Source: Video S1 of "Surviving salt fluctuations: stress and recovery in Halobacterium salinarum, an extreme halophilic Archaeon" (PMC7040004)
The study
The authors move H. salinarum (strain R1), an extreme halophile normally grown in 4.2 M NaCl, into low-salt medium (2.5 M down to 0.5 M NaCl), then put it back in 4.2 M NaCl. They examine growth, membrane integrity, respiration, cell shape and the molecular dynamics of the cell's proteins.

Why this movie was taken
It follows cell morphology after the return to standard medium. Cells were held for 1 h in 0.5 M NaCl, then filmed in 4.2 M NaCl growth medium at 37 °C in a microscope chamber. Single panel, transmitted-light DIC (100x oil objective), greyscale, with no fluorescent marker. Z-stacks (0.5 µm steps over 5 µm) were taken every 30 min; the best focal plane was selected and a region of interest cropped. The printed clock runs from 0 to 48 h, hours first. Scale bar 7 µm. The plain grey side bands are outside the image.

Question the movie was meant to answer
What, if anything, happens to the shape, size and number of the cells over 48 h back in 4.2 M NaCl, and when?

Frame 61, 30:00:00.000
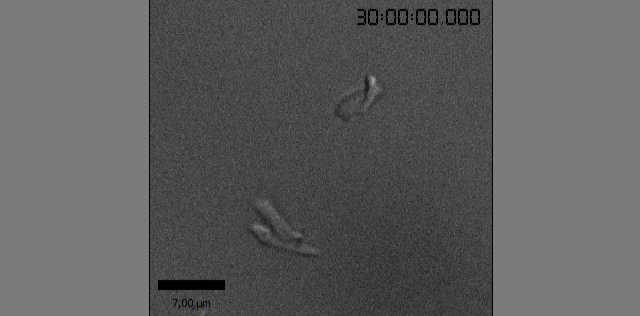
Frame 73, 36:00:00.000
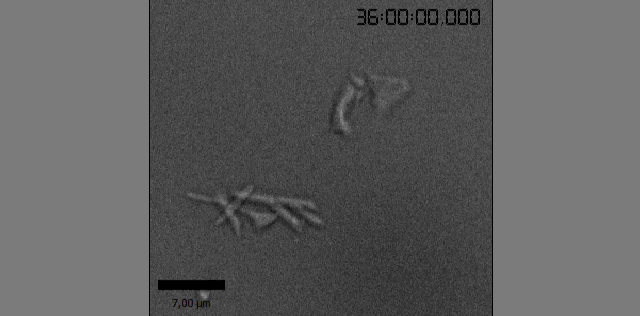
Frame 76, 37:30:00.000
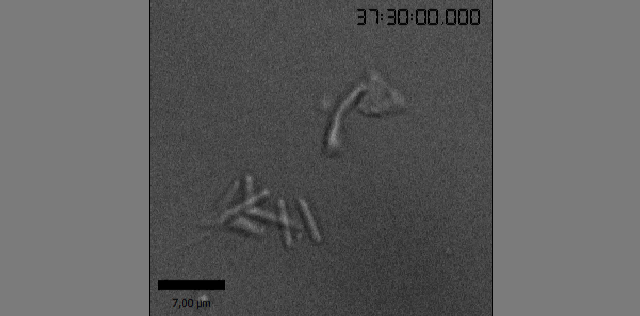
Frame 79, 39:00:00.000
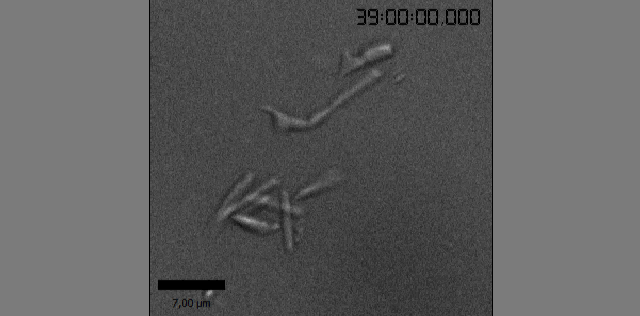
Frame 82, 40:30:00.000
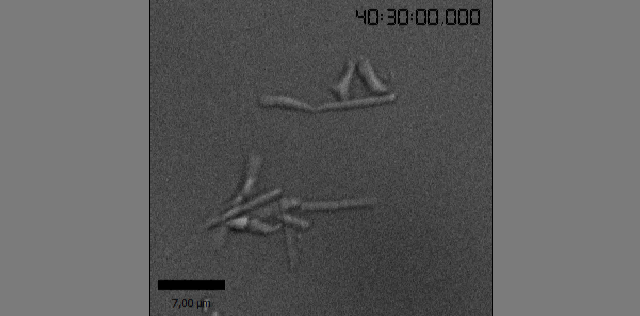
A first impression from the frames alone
Single cells are part rod and part plate, with flared ends that seem to convert last. Seen: the first founder has a narrower stretch and broad end at 26:00, then one narrow bright half and one broad half at 27:00; a daughter has a flared end at 31:30; the ribbon has a narrow arm and flared end at 39:00; its sibling's products keep a flared end at 40:30. Inference: cylinder shaping may be local, perhaps near future division sites, while old ends keep shocked or plate-like envelope that is diluted by division. A twisted plate is the main alternative.

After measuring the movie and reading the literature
Flat cells turn; one is part rod
Salt-shocked archaea recover first as thin flat plates that can look part rod when they twist or turn, but later one cell does keep a rod-thin arm with a broader far end, which division then separates.

What cannot be tested comes first: there is no 3D view, no envelope or cytoskeleton label, no second movie, and 30-min sampling makes pole age an inference. The proposed mechanism is therefore a lead only.

Of the reader's five cited examples, one is supported by measurement, one is better explained otherwise, two could not be measured and one was judged by eye.

The early example fails. The first founder flips as a whole between a narrow, high-contrast form (0.73 and 0.97 µm at 23:30 and 24:30) and a broad, faint one (about 1.6 µm at 24:00, 25:00 and 25:30), as a plate does when it turns. At 26:30 its right half is narrow; at 27:00 the left half is. One of its two daughters continues to flip, between 0.65 and 1.28 µm, until 30:00. A twisting plate explains this most simply. Against it, width and contrast do not oppose each other in every frame (26:30, r=-0.06; 27:00, r=-0.81), and rotation in the plane could also move the narrow half.

The later example mostly survives. An arm in the second lineage stays at 0.57-0.76 µm in 16 of 17 consecutive frames, 37:30-45:30, inside the control-rod range (0.57-0.78 µm in 8 of 9 placements) and at rod-like contrast. The exception, 1.28 µm at 42:30, lies close to another narrow body. The far end is wider in 5 of 5 frames from 38:30 to 40:30 (0.89-1.18 µm). Two cautions: the arm turned little after 38:30, and the flipping daughter twice measured 0.65 µm, so single narrow frames do not prove a rod. In the first lineage one club-shaped cell has a thin shaft in 4 of 4 frames and a wide head in 3 of 3, but a neighbour may contribute. The 31:30 flare was not resolved.

The arm's narrow end appeared when it separated from a triangular body near 38:00-38:30, and division by 41:30-42:00 separates it from the wide end. That could mean rod shaping next to division sites, a bridge drawn thin, or ordinary plate-to-rod change. The wide end itself narrowed to 0.73 µm by 41:30, against a fixed old pole. Conversion order is not shown.

The source paper already reports flat sacculi becoming rods, and Fig. 4 pictures these shapes; Fig. S2 could not be displayed. Midcell S-layer insertion is known in Haloferax. What remains new is small: one measured part-rod cell, and a warning that earlier ones fit turning plates.

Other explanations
Twisted plate or ribbon throughout: preferred at 26:30-30:00 (2 cells). For the arm about 0.25: against it, 16 of 17 narrow frames at rod-like contrast; for it, limited turning and the f86 reading.
Drawing-out of a bridge between two separating bodies: not excluded for the arm, about 0.3; the ribbon narrowing at f73-75 (1.18 to 0.76 µm, noisy) fits this as well as active shaping.
Overlap giving a false club: about 0.35 for the one first-lineage club, since a triangular body sits beside it and is separate by 35:00.
Focus or best-plane choice: alters contrast (dark reversals at f45, f48, f58); about 0.1 as the sole cause of the arm.
Generic plate-to-rod change with no pole memory: about 0.45. For it, the wide end itself narrows at f83-84 (0.86, 0.73 µm).

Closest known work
Nearest: PMC7040004 itself (passages and Fig. 4 opened), which already reports flat sacculi becoming rods in this field. Left as new: one cell measured as rod-thin at one end and wider at the other, and the correction that early part-rod looks fit a turning plate.
PMC7157517 (passages opened): Haloferax volcanii S-layer protein inserted at midcell, midcell elongation proposed. Same idea as the reader's local shaping; differs in species, no shock, no flared old poles in the passages read.
PMC13556191 (passages opened): CetZ1 needed for plate-to-rod change and often at midcell; no part-rod cells in the passages read.
PMC10869688 and PMC7911496, passages opened: rod/disk transitions and triangular or plate cells, at population level.
PMC4369195, requested as the original CetZ paper, was not in the open collection.

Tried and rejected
Automatic segmentation lost faint plate faces and merged neighbours. Thresholded total width was inflated by DIC halos. Max-min distance was kept and tested with jittered axes and nine rod placements; it fails on f53, one rod (f97) and the f64 flare. My first version measured only ten chosen arm frames; measuring all 17 added one contrary frame (f86). Width-contrast anticorrelation is not general: strong at f49, f55 and f57 (r=-0.70 to -0.89), absent at f48, f50-54. 'Flared ends convert last' is not shown: a broad or triangular and a tapered cell remain near 48:00, but identities are insecure.

